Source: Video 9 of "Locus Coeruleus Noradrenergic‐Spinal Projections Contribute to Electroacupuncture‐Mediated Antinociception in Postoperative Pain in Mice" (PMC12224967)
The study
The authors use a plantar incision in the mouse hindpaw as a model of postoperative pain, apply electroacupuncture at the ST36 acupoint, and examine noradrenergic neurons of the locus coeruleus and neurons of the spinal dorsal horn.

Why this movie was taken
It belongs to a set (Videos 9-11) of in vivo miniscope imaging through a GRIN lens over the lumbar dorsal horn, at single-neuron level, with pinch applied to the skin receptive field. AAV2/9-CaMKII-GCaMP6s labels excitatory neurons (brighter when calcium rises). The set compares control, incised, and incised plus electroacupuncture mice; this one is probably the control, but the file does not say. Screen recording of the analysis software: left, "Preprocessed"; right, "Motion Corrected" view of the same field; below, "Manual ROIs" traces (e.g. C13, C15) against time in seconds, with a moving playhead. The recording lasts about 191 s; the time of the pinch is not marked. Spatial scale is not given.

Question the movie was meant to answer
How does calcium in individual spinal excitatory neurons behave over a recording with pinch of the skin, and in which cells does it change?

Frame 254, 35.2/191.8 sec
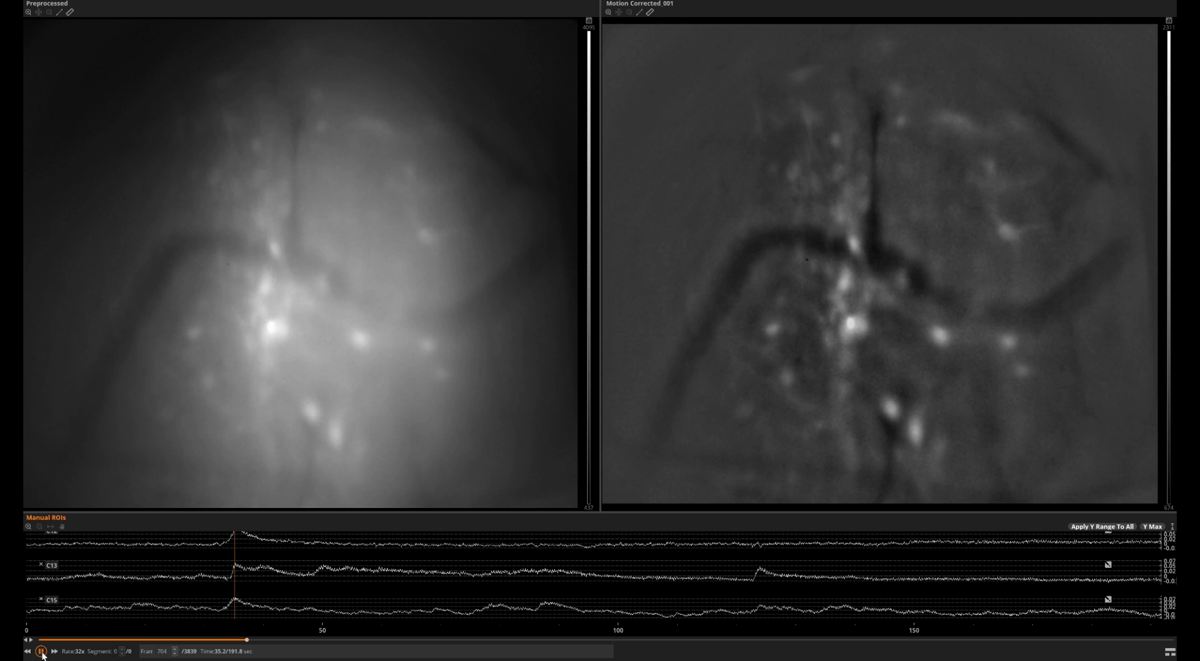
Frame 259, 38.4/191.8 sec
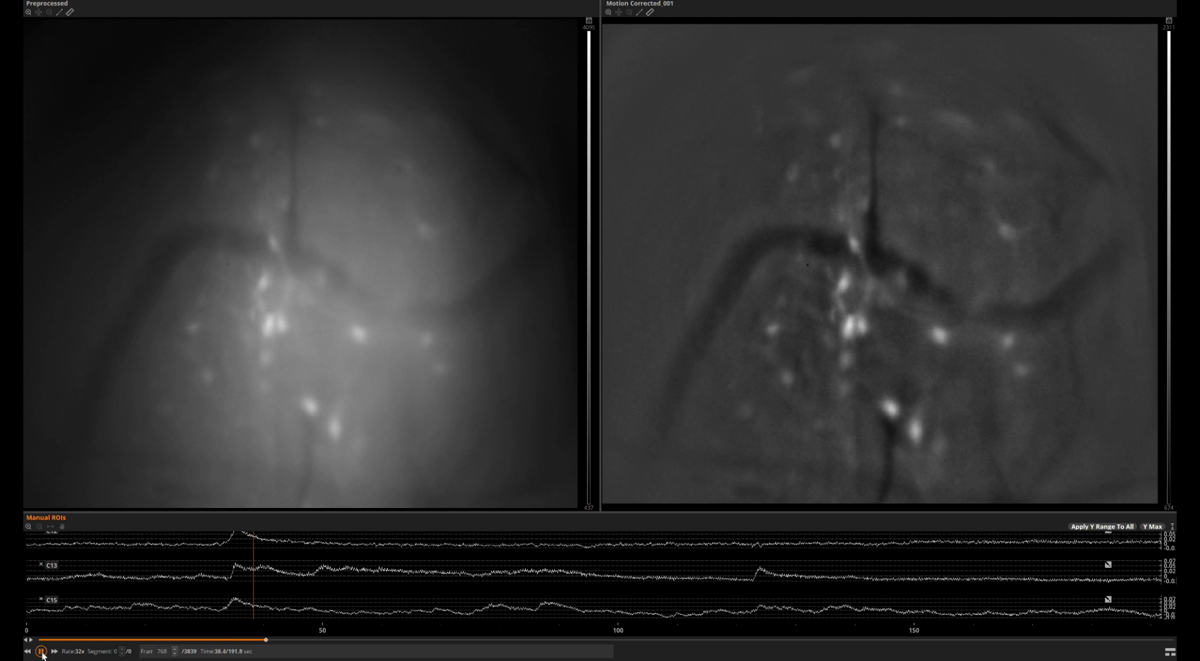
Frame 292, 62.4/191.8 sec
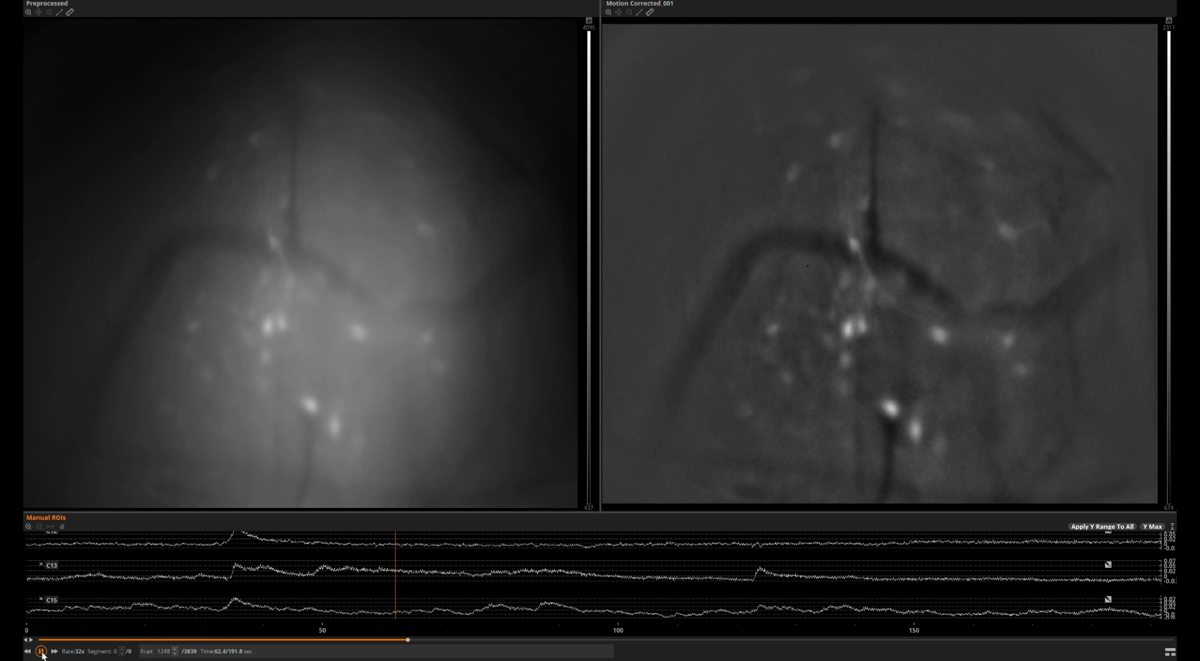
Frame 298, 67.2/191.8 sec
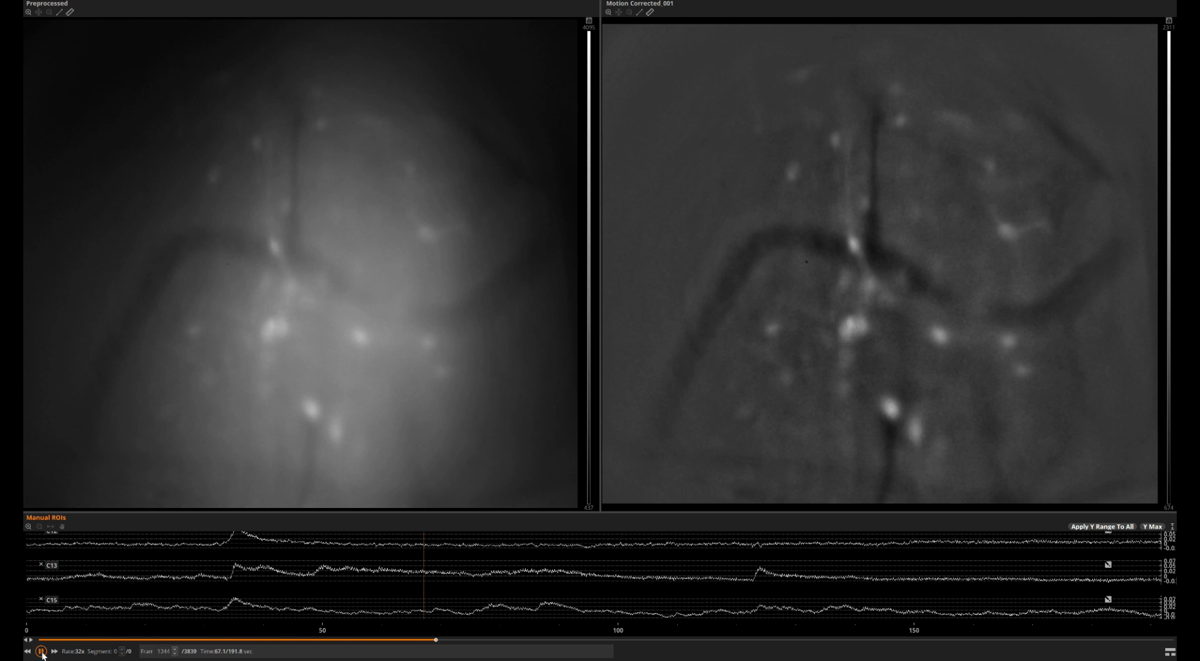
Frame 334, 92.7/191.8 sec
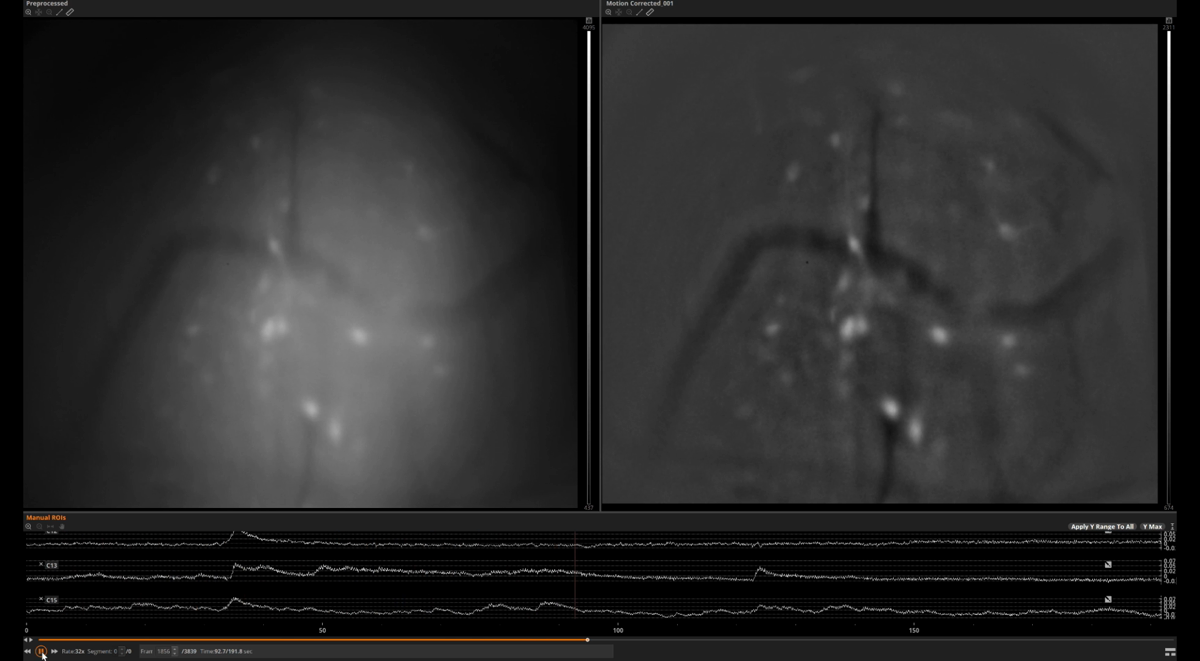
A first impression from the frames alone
Two parallel longitudinal columns are recruited separately: the first wave fills the close-pair column, the fourth fills the column across the vessel. Seen: at frame 254 the glow and a string of small somata form a band along the close-pair side, running along the vessel and past the crossing. At frames 378-380 an even larger glow lies mainly on the other side, with a streak continuing below the crossing beside the two lower somata. The later waves keep this lateral bias. Known: skin afferents end in somatotopic columns elongated along the cord. Inference: the columns could be two skin territories, two afferent classes, or a switch in dominance after the first wave. If the straight vessel is the midline dorsal vein, they could even be the two sides of the cord. The notes assume a lateral direction, but the file does not establish the axis. The sharp change of column between waves of similar size is not explained by the background.

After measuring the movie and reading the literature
Pinch responses shift between strips of spinal cord
In one anaesthetised mouse, response waves in a recording with skin pinch weighted different long, narrow strips of the spinal cord surface, and the most distinctive pattern came back once in a second recording, most simply because slightly different skin was pinched.

The cause of this pattern cannot be tested from the files: no pinch site, pinch time, cord axis or scale is given. What can be tested is whether the spatial difference is real and repeats.

It is real for the two waves the reader compared. Wave 1 of Video 9 favours a long band on the close-pair side of the straight vessel; wave 4 favours the band across it. Of 54 bright spots taken as cells, 23 of 28 on the left took a larger share of wave 1 than of wave 4, against 5 of 26 on the right. Shift was 0.1 pixel or less, and saturation affected 49 of 225,500 pixels.

The wording needs narrowing. Recruitment is not separate: in wave 1 the raw signal rose almost equally on the two sides (34.6 and 32.6 grey levels), and one shared map holds 92% of the wave energy. There are at least three bands, since waves 5 and 6 peak farther right. All five later waves are right-biased in the raw panel, but the filtered panel makes wave 3 left-weighted and wave 2 mixed.

Video 10 is the same field after incision. One of its five waves, the second, reproduces wave 1: r = 0.83 with vessels masked, next best 0.43, largest shifted match 0.26 among all 30 pairs, and 0.64 after session means are removed. So a left-dominated event is not tied to being first. The other four waves match no single Video 9 wave clearly, and all five contain the left band. This looks like graded reweighting around a common pattern. Video 11, a different-looking field, also shows strips that change, but cannot be matched.

The most likely explanation is ordinary somatotopy with slightly different skin pinched (about 65%, inferred). PMC9440908 already showed, ex vivo and with controlled sites, that skin regions map to elongated, side-by-side, overlapping groups. A change of state at one site (15%) and two sides of the cord (12%) remain open; the example section in Fig. 5K shows mainly one-sided expression.

The source paper plots per-cell traces, peaks and areas only (Figs 5 and 7). A practical point, inferred from one recording, is that amplitude depends on the event: the close pair brightened by 84 grey levels in wave 1 and 8 in wave 6.

What is left as new is small: one distinctive pattern, seen in 1 of 6 and 1 of 5 waves in one mouse's field. Logged pinches at mapped sites, with the midline marked, would decide.

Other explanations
1) Two sides of the cord split by a midline vein: about 12%. For: sharp functional edge along the straight vessel. Against: example section in Fig. 5K shows mainly one-sided expression and the drawing pinches one paw; somata lie right beside the vessel; left and right rise together in W1. Not testable without orientation.
2) State, sensitisation or adaptation at one fixed site: about 15%. For: W1 is first in Video 9; Video 10 looks like graded reweighting with the left band always present. Against: the left-dominated event is second in Video 10 and does not persist. A non-monotonic change of state remains possible.
3) Pinch strength or afferent class: about 6%. Against: W1 and W4 are of similar size (field mean +16 vs +20 grey levels) yet differ; class is mainly a depth axis. Not testable.
4) Optical artefact (motion, focus, illumination, display scaling, compression): about 2% for W1 against W4. Against: shift 0.1 px or less, opposite soma-level changes (close pair local contrast +24 in W1, +9 in W4; right branched cell +8.6, +16.3), recurrence in a second recording. Vessel darkening and filtering do affect apparent gaps, and may explain the raw/filtered disagreement for W2 and W3.

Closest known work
Nearest: PMC9440908 (opened, passages). Same: mouse dorsal horn excitatory neurons; different skin sites activate medio-laterally displaced, rostro-caudally elongated, overlapping groups. Differs: ex vivo, two-photon, controlled sites. Left as new here: only that, in vivo with pinch, a distinctive left-dominated pattern occurs in 1 of 6 and 1 of 5 waves in two sessions of one field.
PMC4123881 (opened, passages): in vivo pinch responses over 1.4 mm along the cord at L1. Differs: no change between parallel bands in the passages read.
PMC9554256 (opened, passages): c-Fos; foot input medial, back input lateral. Differs: fixed tissue.
PMC4853475 (opened, passages): lumbar one-photon miniscope; overlapping ensembles for distinct stimuli; tail pinch, position held constant.
PMC4184817, PMC10030868, PMC11723817: titles and abstract openings only, not opened.

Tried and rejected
Own earlier wording that Video 10's other waves 'use the other bands' and match W2 or W4 (unmasked profile r = 0.85) withdrawn: with vessels masked the matches are ambiguous and the left band is present in all 5. Earlier shift-null covered one pair; now all 30 pairs. Reader's 'two columns', 'recruited separately' and 'switch after the first wave' rejected as worded. Whole-frame dF/F rejected for rim inflation. NMF gave one shared map with 92% of energy, so most of the wave signal is common to all waves, which counts against separate recruitment. Negative band means in filtered panels not used as ratios. Within-wave order not pursued: about 1.5 s sampling. Checks (memory) and 15 (no output) failed; registration rerun in a check.

